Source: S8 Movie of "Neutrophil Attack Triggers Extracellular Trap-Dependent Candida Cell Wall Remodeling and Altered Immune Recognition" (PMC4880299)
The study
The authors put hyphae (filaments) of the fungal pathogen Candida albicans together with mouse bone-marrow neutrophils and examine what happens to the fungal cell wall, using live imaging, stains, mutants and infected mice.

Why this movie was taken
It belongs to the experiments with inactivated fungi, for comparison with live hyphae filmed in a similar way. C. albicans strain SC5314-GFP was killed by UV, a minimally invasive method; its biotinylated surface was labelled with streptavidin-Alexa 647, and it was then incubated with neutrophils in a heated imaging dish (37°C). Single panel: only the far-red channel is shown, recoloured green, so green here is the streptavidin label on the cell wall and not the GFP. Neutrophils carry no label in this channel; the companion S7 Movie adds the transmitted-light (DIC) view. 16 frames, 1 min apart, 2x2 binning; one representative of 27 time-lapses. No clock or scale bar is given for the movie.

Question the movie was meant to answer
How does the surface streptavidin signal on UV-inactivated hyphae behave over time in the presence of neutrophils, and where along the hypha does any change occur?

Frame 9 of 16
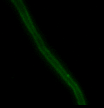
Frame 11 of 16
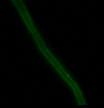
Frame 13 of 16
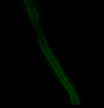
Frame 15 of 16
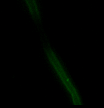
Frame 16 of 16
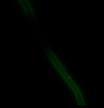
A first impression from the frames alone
The coat of a dead hypha loses its streptavidin signal under one spread neutrophil. Seen: label is continuous to frame 12, dims locally at frame 13, and a nearly dark gap separates two labelled stretches by frame 16, while wall elsewhere keeps its label. The gap follows the same patch of wall as the hypha moves. Inference: the UV-killed fungus cannot remodel its wall, so neutrophil action alone can remove or silence the surface label. Loss of this label on live hyphae therefore cannot by itself be taken as fungal remodelling. Protein stripping and dye destruction remain unseparated.

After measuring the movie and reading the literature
Dead fungus loses surface label under neutrophil
When a neutrophil wraps around a UV-killed Candida filament, the fluorescent label on the wall beneath it disappears within about four minutes while label elsewhere only fades slowly, as the source paper itself reports.

What cannot be tested comes first: this movie is one UV-killed hypha met by one spreading neutrophil, with no z-stack, no second dye and no oxidase block. It shows where and when the label goes, not how. 

A neutrophil that meets a filament too long to swallow spreads along it. Here the filament is killed, and its surface carries a far-red streptavidin label. Following one patch of wall from a bright landmark, the patch keeps pace with distant wall through all of frames 1-12 (ratio 0.99-1.03), then falls to 54, 21, 9 and 1% in frames 13-16. A wide band that tolerates blur gives the same fall. Distant wall fades about 4% per frame. The gap opens in the middle and widens both ways on the same wall. The companion view, the same recording, shows the neutrophil beside the hypha at frame 12 and over the fading wall afterwards. 

Some measurements are less clean. At frame 13 the reference wall drops 14% and the wall above the gap drops further, then recovers, so focus or movement contributes to that frame. The background is clipped to zero, so faint residual label is invisible. 

Two of two independent sequences, both on live fungus, show local loss: streptavidin in S1/S2 and Hwp1-GFP in S3/S4, where part of one step is movie-wide. A neutrophil near the lower bend in a single frame left no gap. 

The interpretation is supported, but it is the paper's own. The authors write that UV-inactivated fungi lose streptavidin at attack sites without later chitin deposition or glucan exposure, and plot 27 attacked sites against 27 unattacked and 27 neutrophil-free: about 17% against about 86% two minutes after attachment. They never read label loss on live hyphae as fungal remodelling; they call it neutrophil damage from Fig 1, so the reader's warning corrects nobody. 

On live fungi the paper also ran several of the checks the reader proposed. Oxidase-deficient neutrophils degrade label at about half of attachment sites, against 95% for wild type (see also), which leaves an oxidase-independent part. Neutrophils lacking three active serine proteases show no defect. An anti-HRP control is reported as protein loss (image not available). My inference is that oxidants do most of the work. How much is dye destruction is open, but neutrophil oxidants acting on fluorophores are known (PMC5839695). 

Verdict: real, correctly explained, and already published as the point of the movie.

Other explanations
1. Dye oxidation or quenching without protein loss: 25-30% as the main cause of the signal drop. For: oxidase dependence, minute-scale speed, cited GFP bleaching in phagosomes. Against: the paper's anti-HRP control and partial Hwp1-GFP loss. Not separable here. 
2. Focus shift or lifting of the segment: 3% as the main cause, though it may add to frame 13, when wall above the gap dips and recovers. Against: wide-band integral falls to 1% as well, and the loss continues in frames 14-16 while the wall above recovers. No z-stack, and a clipped background could hide blurred light. 
3. Photobleaching: under 1%; uniform, about 4% per frame. 
4. Optical shading by the cell: under 2%; neutrophils are nearly transparent and the loss keeps growing after coverage. 
5. Elastase, cathepsin G or proteinase 3 as main route: 5-10%; DPPI result against; other proteases untested. 
6. Fungal shedding or remodelling: under 2%; the fungus was UV-killed, but viability of this hypha is not shown.

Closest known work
PMC4880299 (opened; source): same movie, same reading, quantified with controls. Nothing essential is left as new. 
PMC5839695 (opened by passages): neutrophil-like cells oxidise roGFP2 in phagocytosed bacteria within seconds, needing NADPH oxidase and, for full effect, myeloperoxidase; cites earlier GFP bleaching. Same idea of oxidant acting on a fluorophore, different target and probe. 
PMC5897098 (opened by passages): macrophages partly engulf C. albicans hyphae, with local oxidase product around killed hyphae; same geometry, other cell type, no label loss in the passages read. 
PMC12256248 (opened by passages): neutrophil swarms on live hyphae, myeloperoxidase matters; no surface label loss in the passages read. 
PMC10746268 (not opened; abstract opening): HOCl kills C. albicans.

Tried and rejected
Focus, bleaching and duplicate frames as sole causes. Loss at the earlier contact near the lower bend (1 neutrophil in S7 frame 3, gone by frame 4): frame 4/3 ratios 0.90-1.00 with no local deficit; one event, and true contact cannot be proved, so no claim about a contact-time threshold. Slower loss on dead than live hyphae: paper means about 17% and 8% at T+2 come from separate experiments, and here onset is known only to 1 min, so no claim. A sharpness index of the reference wall was flat within noise (0.30-0.37) but was not calibrated on a known blur, so it is not used as evidence. Seven searches found no separate report on UV-killed hyphae; they cover open titles and abstracts only.

